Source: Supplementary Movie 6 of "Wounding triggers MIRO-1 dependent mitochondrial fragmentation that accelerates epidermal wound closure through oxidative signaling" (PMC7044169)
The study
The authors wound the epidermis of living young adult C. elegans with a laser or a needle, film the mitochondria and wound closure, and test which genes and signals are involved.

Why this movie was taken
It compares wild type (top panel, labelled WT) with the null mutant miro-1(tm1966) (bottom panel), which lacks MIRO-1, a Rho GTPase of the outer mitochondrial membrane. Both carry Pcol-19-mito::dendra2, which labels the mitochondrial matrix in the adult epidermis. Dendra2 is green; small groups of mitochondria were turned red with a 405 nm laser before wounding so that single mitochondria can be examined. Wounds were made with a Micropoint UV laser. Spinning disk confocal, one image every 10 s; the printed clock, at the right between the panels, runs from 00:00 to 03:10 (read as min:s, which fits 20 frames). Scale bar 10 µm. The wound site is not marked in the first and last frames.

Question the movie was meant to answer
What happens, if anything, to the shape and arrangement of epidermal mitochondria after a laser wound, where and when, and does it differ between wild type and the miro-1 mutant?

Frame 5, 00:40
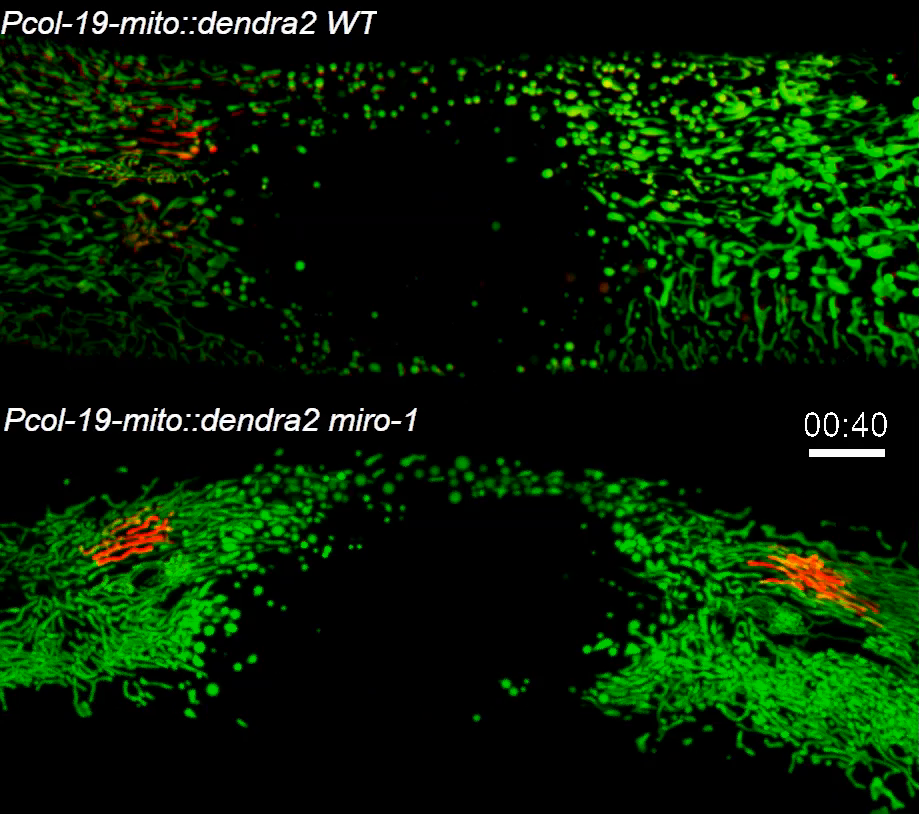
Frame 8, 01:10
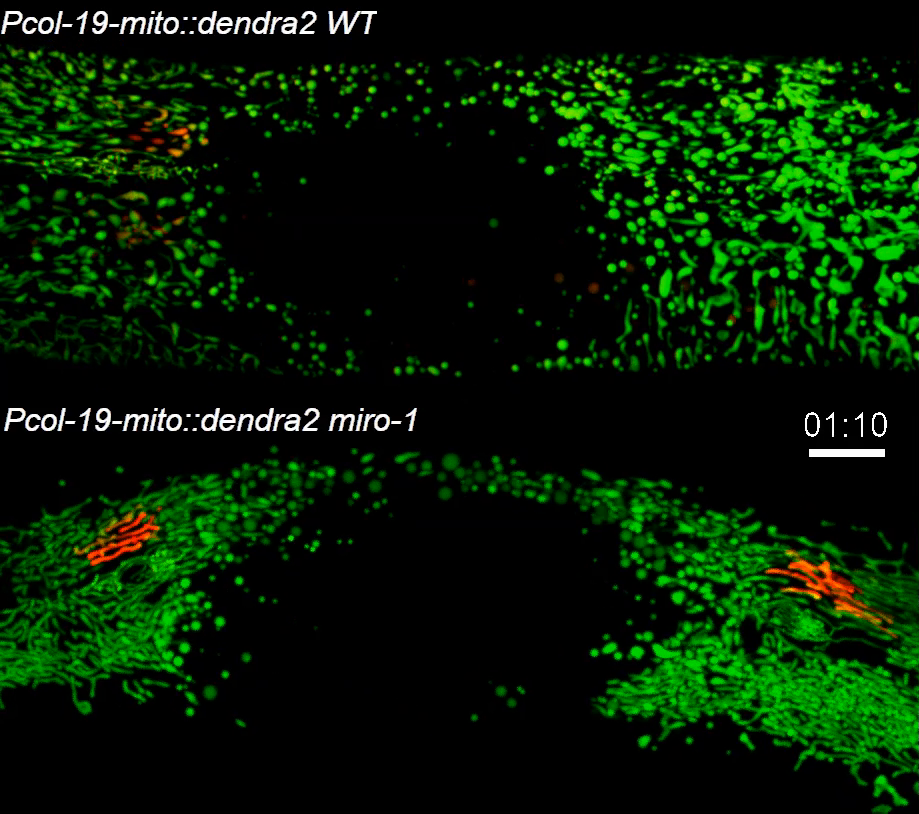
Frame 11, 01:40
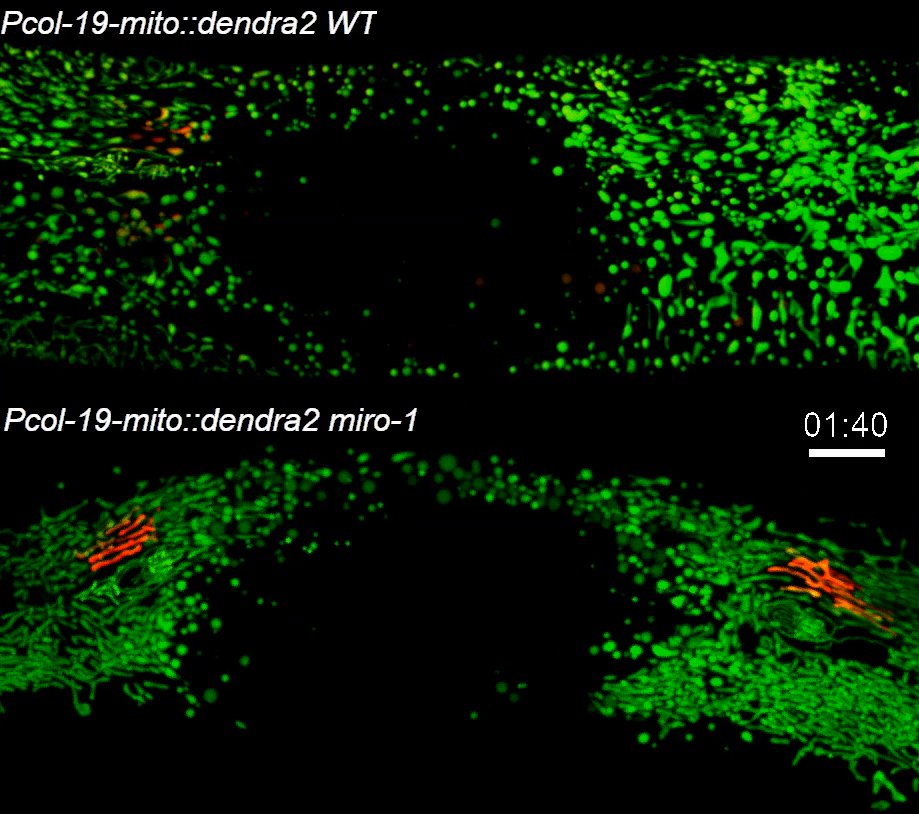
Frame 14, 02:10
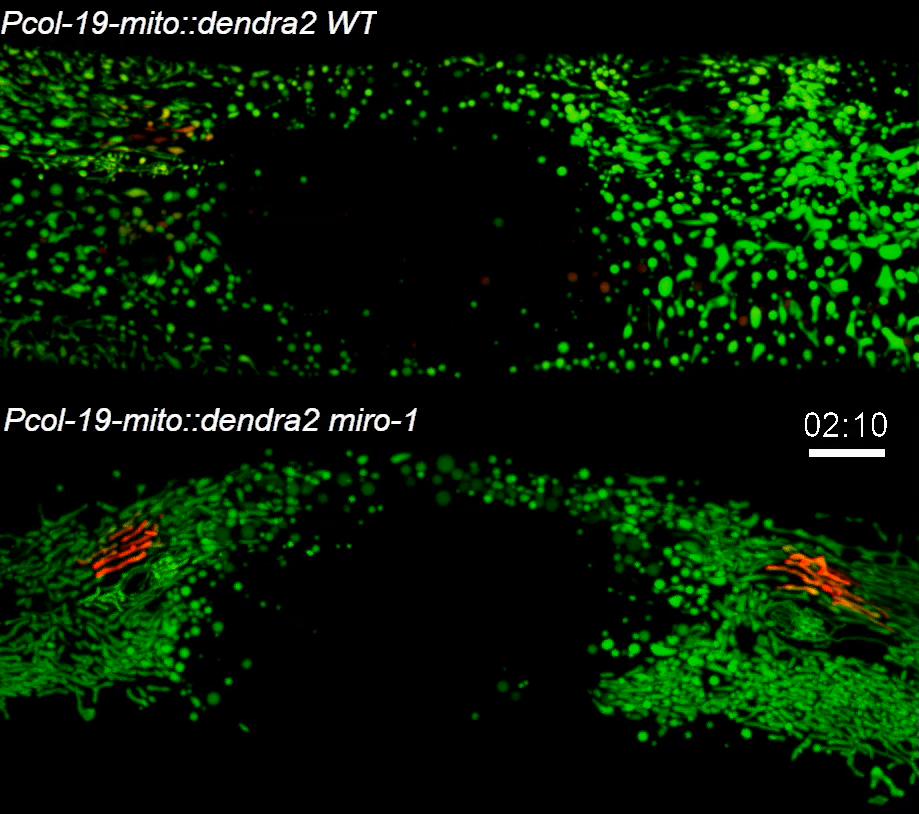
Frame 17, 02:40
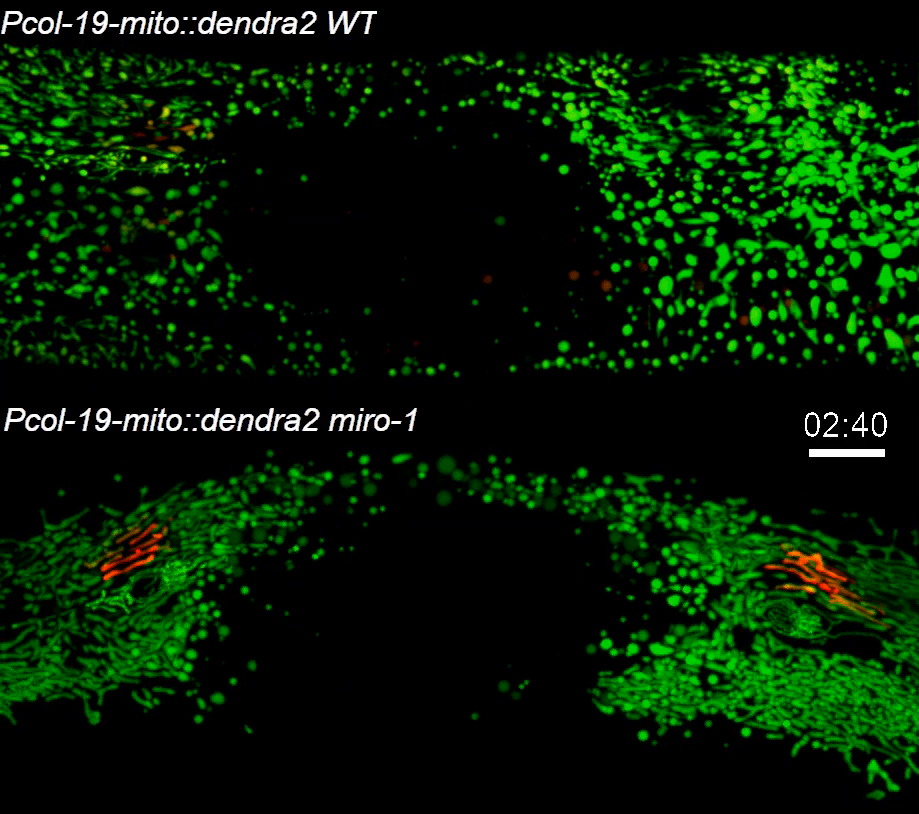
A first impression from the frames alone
Two adjacent bands of the same mutant flank respond differently at similar wound distance. Seen: from 00:40 one band becomes separate spheres and rods for many µm inward. The neighbouring dense band keeps packed, aligned rods and tubules almost up to the wound edge through 03:10, apart from a few large beads along its border. Two animals and genotype cannot explain this, because both bands are in one animal beside one wound. Inference: dense packing or cytoskeletal anchoring, local Ca2+ or potential, or unequal damage sets sensitivity. If so, MIRO-1 loss gives patchy rather than uniform protection, and pooling regions could hide it.

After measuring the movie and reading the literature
Uneven mitochondrial rounding beside one mutant wound
Beside one laser wound in one mutant worm, mitochondria in the upper band look rounder than in the lower band within a narrow rim, but crowding and a loss of signal across the whole upper band explain much of this, and the other side of the same wound shows the reverse.

No test of cause is possible here: calcium, membrane potential, anchoring and depth were not recorded. The one proposed cause that can be tested, starting density, came out against the idea.

What is seen is modest. In the miro-1 animal, on the right side of the wound, the upper band becomes separate spheres while the lower band keeps packed rods. The laser spot is visible in frame 4, and the lower band is nearer to it. Roundness is higher in the upper band at 22-34 µm (0.32 v 0.14, then 0.20 v 0.11), was equal before the wound, and is alike again from about 34-40 µm. This is a rim of about 12 µm, in 1 of 2 flanks. On the left flank the lower side is rounder (0.17 v 0.11); I misquoted that flank in my first report.

Two things besides biology feed the difference. First, crowding. Overlaying the upper rim on itself until as crowded as the lower lowers its score from 0.174 to 0.096-0.115, against 0.076-0.084 for the real lower rim. Most of the gap goes, but not all. Second, the upper band loses about half its brightness, near the wound and far from it, while the lower loses little near and a quarter far. That fits the band tilting out of focus during recoil, though bleaching or real loss is possible.

Against a pure artefact: both rims were equally covered before wounding (0.95 v 0.91). The later thinning of the upper band may be part of its response, so correcting for it may be too strict. Against 'dense packing protects': that equal start, and 21 flanks in 11 animals in which the denser half before wounding was the less round in only 11 (rho -0.16, p 0.49). Halves differ by at least 0.05 in 6 of 21 flanks, including wild type and mcu-1, and in 0 of 2 flanks of the second miro-1(tm1966) wound. So nothing ties the unevenness to loss of MIRO-1. The lower band is also not spared: it holds short rods and beads.

The source paper prints this animal in Fig 3c, describes the restricted response, and averages 20 lines per animal without comparing bands. Uneven responses of mitochondria within one cell are well known. The concern about pooling is fair in principle, but this movie does not show that pooling hides protection.

Conclusion: a small, real unevenness of appearance in one flank, its cause untested, partly produced by crowding and probably by focus. Many animals, z-stacks and a calcium reporter would be needed.

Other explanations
1. Uneven local damage (off-centre rupture, cavitation or Ca2+ entry) makes the upper rim round and lose material more (about 25%). For: cleared zone is off-centre from the spot; upper rim loses half its coverage. Against: far upper band dims as much; Ca2+ and membrane damage not imaged.
2. True resistance of the lower band's mitochondria from packing or anchoring (about 10%). For: residual after overlay; rods at the tip. Against: packing was equal before the wound; pre-wound density does not predict roundness across 21 flanks; on the left flank of the same animal the lower side is rounder, though it was also less covered before (0.61 v 0.95), which a density effect would predict.
3. Separate cells, seam versus hyp7 (about 5%). A lens-shaped fine network in the gap stays unchanged, but both bands are probably hyp7 (established anatomy; no marker here).
4. Patchy protection specific to miro-1 loss: not supported; the WT right flank shows a larger gap (0.11 v 0.24).

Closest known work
PMC7044169 (source, opened): nearest; prints this animal and the restricted miro-1 response by distance. New here is only the per-band measurement in one animal. PMC2680654 (opened): review; mitochondria in different regions of one cell differ in shape and in response to calcium and oxidative stress. Same kind of phenomenon, but no wound, worm or MIRO-1. PMC9712903 (opened): review of the MIRO-1-dependent spread, by distance only. PMC8476025 (opened): concentric damage and Ca2+ zones around pulsed-laser wounds in fly epithelium; no mitochondrial bands.

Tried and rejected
My first verdict, 'artefact of crowding', is withdrawn: the bands began equally covered and a residual survives the overlay. Lower band farther from the laser: rejected, it is nearer. Starting density: rejected as an explanation for this flank. Connected-component length: failed, packed mitochondria merge before wounding. Local-maximum counts: confounded by brightness. Template tracking near the edge: too weak (0.35-0.6). First cross-movie pass used wrong scale bars, redone. The correlation of roundness with post-wound coverage (17 of 21 flanks, rho -0.68) cannot separate cause from score bias.

